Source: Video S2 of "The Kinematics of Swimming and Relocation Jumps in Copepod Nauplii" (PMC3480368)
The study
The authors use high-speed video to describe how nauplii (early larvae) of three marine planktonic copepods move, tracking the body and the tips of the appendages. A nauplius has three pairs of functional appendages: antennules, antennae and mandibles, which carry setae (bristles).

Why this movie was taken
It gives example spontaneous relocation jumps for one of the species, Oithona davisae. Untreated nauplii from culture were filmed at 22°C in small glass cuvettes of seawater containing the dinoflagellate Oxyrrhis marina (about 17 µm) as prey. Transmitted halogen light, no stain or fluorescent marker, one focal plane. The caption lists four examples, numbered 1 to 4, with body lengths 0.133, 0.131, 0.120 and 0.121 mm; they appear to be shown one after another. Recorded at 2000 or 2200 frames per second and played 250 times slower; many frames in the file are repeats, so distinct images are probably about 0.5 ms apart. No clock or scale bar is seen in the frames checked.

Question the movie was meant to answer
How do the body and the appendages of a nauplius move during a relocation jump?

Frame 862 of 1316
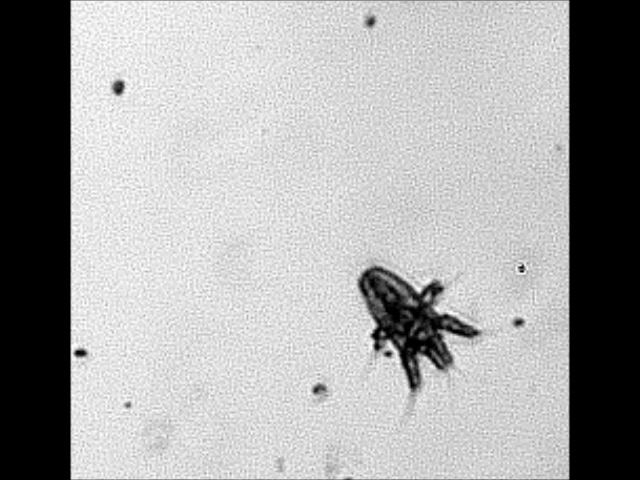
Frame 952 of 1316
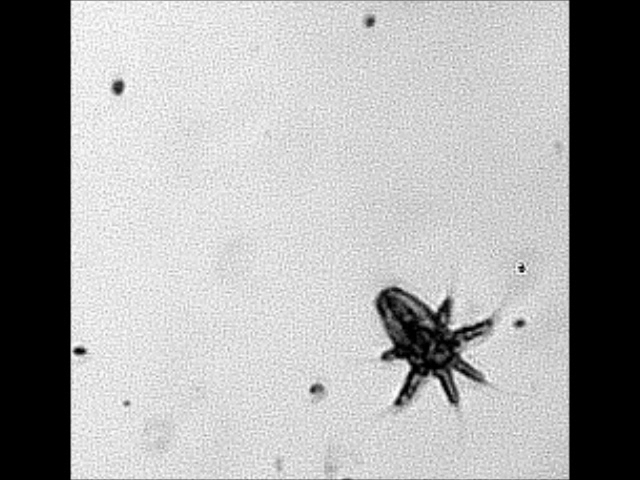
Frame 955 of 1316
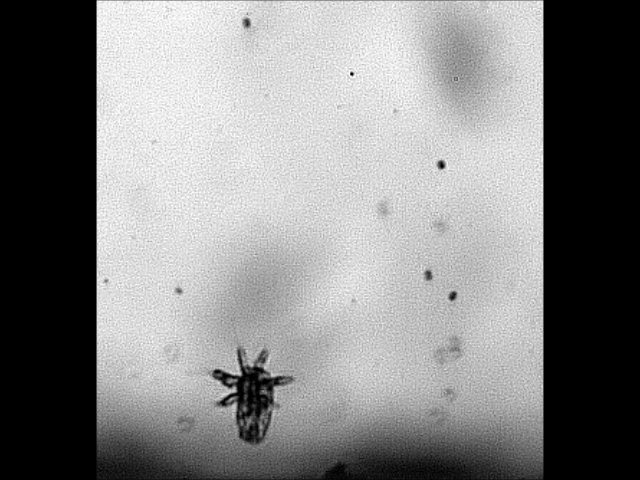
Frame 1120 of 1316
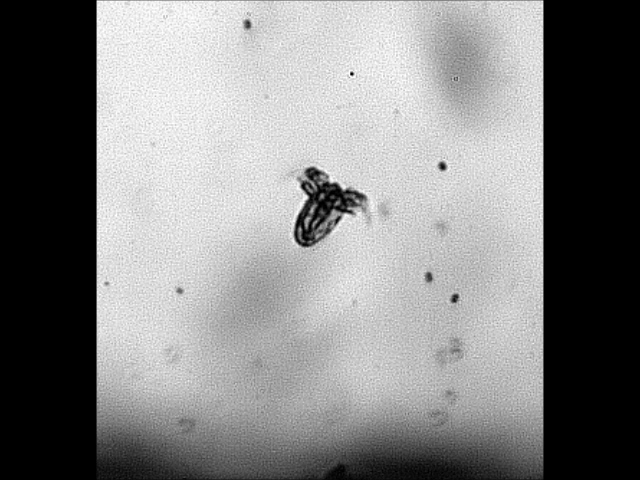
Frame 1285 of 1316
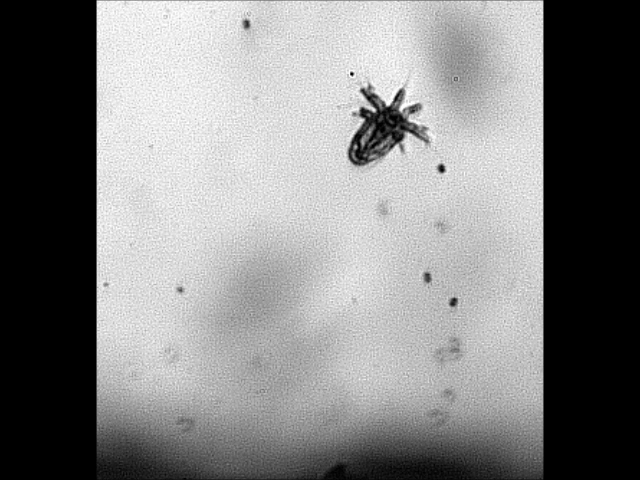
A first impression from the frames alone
Slow reopening of the limbs moves the body forward, as if part of the next stroke were spent before rest. Seen: after the last recovery the limbs are gathered at the head. They then open slowly, the antennae swinging outward and somewhat backward, and the body creeps ahead about 0.25-0.33 length in all four larvae. Each larva is first seen with its antennae already spread, and its first stroke is short. Established: where viscosity fully dominates, displacement depends on the path of limb shapes, not on speed. Inference: the creep may be the first part of an antennal stroke made slowly, and the next jump's first stroke the remainder. The sum falls short: in larvae 3 and 4, creep plus first stroke is roughly 0.75-0.9 length, against about 1.2-1.5 for a full stroke. The missing distance could come from setae spreading only at high speed, from the absent mandible-first phase, or from real inertia. The bookkeeping assumes that the creep before each jump matched the creep seen after it. Residual flow near the body is another possible cause of the creep.

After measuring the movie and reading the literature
Larvae creep forward while settling their limbs
After its last swimming stroke, a tiny copepod larva swings its limbs slowly back to a resting pose and moves forward about a third of a body length in step with them, something the source paper already describes in words.

A copepod nauplius jumps by sweeping its limbs backward and then bringing them forward, which pushes it slightly back. The reader saw that after the last recovery the limbs reopen slowly and the body creeps forward, and suggested that this is the first part of the next stroke, spent before rest.

Three needed tests are missing. No clip shows the creep before and after one rest, no flow model was built, and the Temora clips could not test the bookkeeping.

The creep is real in 4 of 4 Oithona larvae: 0.29, 0.34, 0.40 and 0.33 body lengths. Body position is almost a straight line against antennal angle in all four (r 0.995-0.999). Two smooth decays would correlate anyway, so controls matter. Before the jump, limbs still, no body moves. Particles about a body length away mostly stay put, and one beside a limb of larva 3 hardly moves as the body passes. The body is going backward just before the creep, so it is not coasting. Late in larva 2 the body drifts slightly while the antennae are nearly still, which counts against exact coupling. The creep also appears in 6 of 6 clips of two other species, without limb tracking. That limb motion drives it is a strong inference.

The split stroke is much less secure. Creep plus first stroke gives only 64-68% of a full stroke in 3 of 3 Oithona larvae. A full stroke has 0.8-1.0 lengths left after the antennae pass the rest angle in larvae 1 and 3, well above their first strokes; only larva 4 fits. The slow and fast distances for the same antennal window are of the same order, but slow is larger in 3 of 4 larvae.

In 4 of 4 Acartia clips the sum is 0.85-0.98. The paper says Acartia mandibles hardly move, so the Oithona shortfall may partly be a missing mandible-led phase. But three of the four Acartia are far larger, and a rough reading of the paper's Fig. 2 narrows the gap to about 0.70-0.75 against 0.81. The cause is untested.

The source paper already states that after the last beat the limbs go back to rest 'while the nauplius moves slowly forward and eventually stops', and Fig. 2A plots the short initial beat. Fig. 4 and Table 1 do not treat the creep. What is left as new is the measured angle-displacement relation and the sum. Low-Reynolds nauplius models use the same principle; the key ones by Lenz and Takagi could not be checked. The finding is mostly already described.

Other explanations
1. Coasting (about 2%): the body moves backward before the creep in 4 of 4, and the paper's Stokes time for the smallest nauplii is 1 ms, against e-folds of 2-4.4 ms.
2. Residual flow carrying the body (about 5%): particles at 1-1.4 BL barely move; one particle near a limb moves about a tenth as far as the body. Only one particle lay this close, so a thin near-body flow is not fully excluded.
3. Sinking, stage or camera drift (<1%): larvae 1, 2 and 4 creep toward the image top and larva 3 toward the lower right; no motion before the jump.
4. Shared smooth decay giving correlation without cause: weakens the r values; answered only in part by the controls, and larva 2's late drift counts against exact coupling.
5. Roll or tilt mimicking displacement (<2%): 0.3-0.4 BL is too large at the small rotations seen.
6. The first stroke is simply weaker or differently coordinated (likely contributor, perhaps the main one): after the antennae pass the rest angle a full stroke still has about 0.8 BL left in larva 1 (first stroke 0.49) and 0.9-1.0 in larva 3 (first 0.54). Only larva 4 fits the split (about 0.7 against 0.63).
7. Body size or Reynolds number, rather than mandibles, explains the A. tonsa-Oithona gap: not excluded.

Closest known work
PMC3480368 (opened; source, nearest): same slow forward finishing phase and a short initial beat. Left as new: creep size, its near-linear relation to antennal angle, and the creep + first-stroke sum.
PMC8268059 (opened at keyword passages): low-Reynolds two-leg copepod nauplius model, the same leg-path principle; no settling phase in the passages read. It cites Takagi 2015, Lenz et al. 2015 and Niimoto 2020, which searches did not return, so unchecked; they could hold the same idea.
PMC3483301 (opened at keyword passages): attack jumps and appendage order in these species; no creep in the passages read.
PMC7671147 (search abstract only): barnacle nauplius kinematics.

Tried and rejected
Threshold segmentation kept limb bases and was replaced. T. longicornis first strokes: T1 tracking failed early (NCC down to 0.82, overlay off the body), T2 starts with a turn, so no test. Literal remainder rule: fails in larvae 1 and 3, fits larva 4.
Against the species contrast: reading the paper's Fig. 2 by eye and borrowing a creep of 0.33 BL gives about 0.70-0.75 for its Oithona and about 0.81 for its small A. tonsa, a much smaller gap than in my clips.
Limits: fast-stroke angles read from minima lists (about +/-1 frame); full strokes are gross forward distances; creep before a jump assumed equal to creep after it.

